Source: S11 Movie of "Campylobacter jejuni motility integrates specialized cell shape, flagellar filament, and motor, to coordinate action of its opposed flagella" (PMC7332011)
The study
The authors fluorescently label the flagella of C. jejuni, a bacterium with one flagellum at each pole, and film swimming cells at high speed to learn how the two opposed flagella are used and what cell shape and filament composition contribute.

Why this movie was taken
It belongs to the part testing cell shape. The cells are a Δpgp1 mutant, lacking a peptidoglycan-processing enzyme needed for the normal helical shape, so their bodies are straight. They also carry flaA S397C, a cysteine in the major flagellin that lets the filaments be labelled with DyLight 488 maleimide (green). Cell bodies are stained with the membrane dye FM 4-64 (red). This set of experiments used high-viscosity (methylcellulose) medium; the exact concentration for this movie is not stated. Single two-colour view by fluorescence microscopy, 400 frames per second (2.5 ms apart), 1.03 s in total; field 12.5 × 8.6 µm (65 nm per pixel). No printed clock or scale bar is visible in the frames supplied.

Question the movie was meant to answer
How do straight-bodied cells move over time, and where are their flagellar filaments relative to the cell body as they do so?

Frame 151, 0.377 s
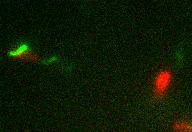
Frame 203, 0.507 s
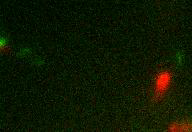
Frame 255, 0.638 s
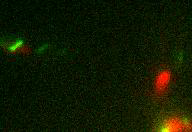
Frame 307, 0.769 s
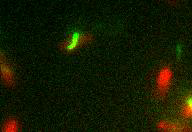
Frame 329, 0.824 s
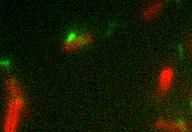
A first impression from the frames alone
Straight cell reverses repeatedly without exchanging wrapped and unwrapped flagella. Frames: the cell backs from about 0.357 s, goes forward from 0.420 s, re-enters backing by 0.595 s and turns forward again near 0.80 s. FlaA stays over the same body half and the faint filament stays off the opposite pole. At the two turns in full view (about 0.420 and 0.80 s), the waves on the free filament flip with travel. Known: in wild type in viscous medium the two poles are expected to swap roles on reversal. Inference: the straight body prevents unwrapping, and reversing the free motor alone is enough to change direction. Limits: one cell, wrapping inferred from projections, and the third turn is out of view.

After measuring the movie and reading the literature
Straight cell reverses without swapping its flagella
One straight Campylobacter cell changes direction four times in about a second while the same flagellum stays on its body and the other reverses its wave, which is what the authors made this movie to show.

What could not be tested comes first: this is one cell, filmed in projection, with no marker of body rotation and no rescued or second straight strain. The cause of failed unwrapping and the sense of each motor are therefore inferred.

Campylobacter jejuni swims with one flagellum wrapped over the body and the other trailing. Wild-type cells usually exchange these roles on reversal; S5 shows one exchange. In S11 the straight Δpgp1 cell does not. It turns at frames about 140, 169 and 320, and once out of view between 205 and 245. Roles are the same before and after all 4 turns: in 14 of 14 windows the bright filament is over the body and the faint one beyond the same pole. The faint filament is lost for only a few frames while the cell is off the edge. At both turns in full view the free filament's wave flips within a few frames of the change in travel, and aliasing is unlikely.

None of this is new. The caption of this movie states that straight cells reverse without unwrapping and that the free filament alternates between lagging and leading. Fig 4B supplies the population score the reader asked for: 90 of 126 Δpgp1 switches without unwrapping, against 33 of 107 in wild type. Wild-type exchange is usual, not universal. The one S10 cell tracked paused and resumed the same way, so it does not repeat the reversal.

The clause that reversing the free motor alone is enough is not established. At the edge turn the free wave was already mostly inward from about frame 104, yet the cell drifted forward until about 140, when outward waves on the wrapped filament ended. In the other direction, from 170 to 198 the cell ran forward although wrapped-filament waves ran inward. During both backing runs the wrapped filament showed no fast stripes. That fits the authors' presumption that both filaments turn CW, if the wrapped one roughly cancels body spin, but a stalled filament fits too. Backing at 28-32 um/s is slower than some forward runs (30-43), though nearly equal to the adjacent one.

What is left is timing: the two filaments' waves changed at different moments at 2 of 3 observed turns. The clearest lag is near the image edge with a weak signal, so I treat it as a lead. The nearest other paper opened, on Helicobacter suis, describes bundles moving between wrapped and extended states.

Verdict: a sound observation, already the stated point of the movie.

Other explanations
1. Free motor alone reverses. For: travel matches free-wave direction in 5 of 5 steady runs. Against: about 35 frames of inward free wave before the turn at 140, and the wrapped filament changes state at all three observed turns. About 0.25.
2. Filament lies alongside, not around, the body. For: single projection, one-sided bulge. Against: diagonal stripes travel over the body in forward runs, as in wild-type S5. Needs three-dimensional imaging; not runnable. About 0.1.
3. Roles swapped out of view, or a different cell returned. Against: same bright and faint filaments at the same poles. The turn is unseen; about 0.03.
4. Aliasing inverts wave direction. Against: 2-7 px/frame, repeat rates at most 93 Hz against a 200 Hz limit. Below 0.03 for the free filament in steady runs.
5. Drift or collision. Against: directed travel tied to the wave while the neighbouring cell stays put. Below 0.02.
6. Altered wall stiffness or surface rather than straightness. Not testable here; the authors leave stiffness open. About 0.2.

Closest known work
PMC7332011 (source; opened): same movie and same conclusion. It gives no per-filament wave measurements and presumes CW rotation of both filaments. Left as new: only the timing of the two filaments' waves in this one cell.
PMC6158295 (Helicobacter suis; opened at selected passages): nearest other paper opened. Bipolar bundles combine extended and wrapped states, with 8 captured transitions averaging 131 ms. Same: opposed wrapped and extended flagella. Differs: tufts, transitions between states, and the passages read contain no straight mutant or reversal with roles kept.
Seen as search abstracts only: PMC5711944 (Pseudomonas putida push, pull, wrap), PMC3310789 and PMC3961634 (Pgp1, Pgp2 shape), PMC7696710 (time lags between two E. coli motors).

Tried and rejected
Tests the claim needs but that cannot be run here: body rotation, three-dimensional wrapping, complemented and second straight mutants, many cells.
First tracking script failed on a missing module and a role script on an empty mask; both rewritten. Splices, repeated frames, a different returning cell and aliasing were checked and rejected. Whole-window slope gave no usable free-filament speed in 113-142, and slopes of the slow wrapped filament in backing often hit the search limit, so no speed is claimed. S10 track jumped to other objects after about frame 175 and is not used beyond 170. S5 stripes are near the sampling limit at frames 62-82. Searches found nothing closer on asynchronous switching in Campylobacter.

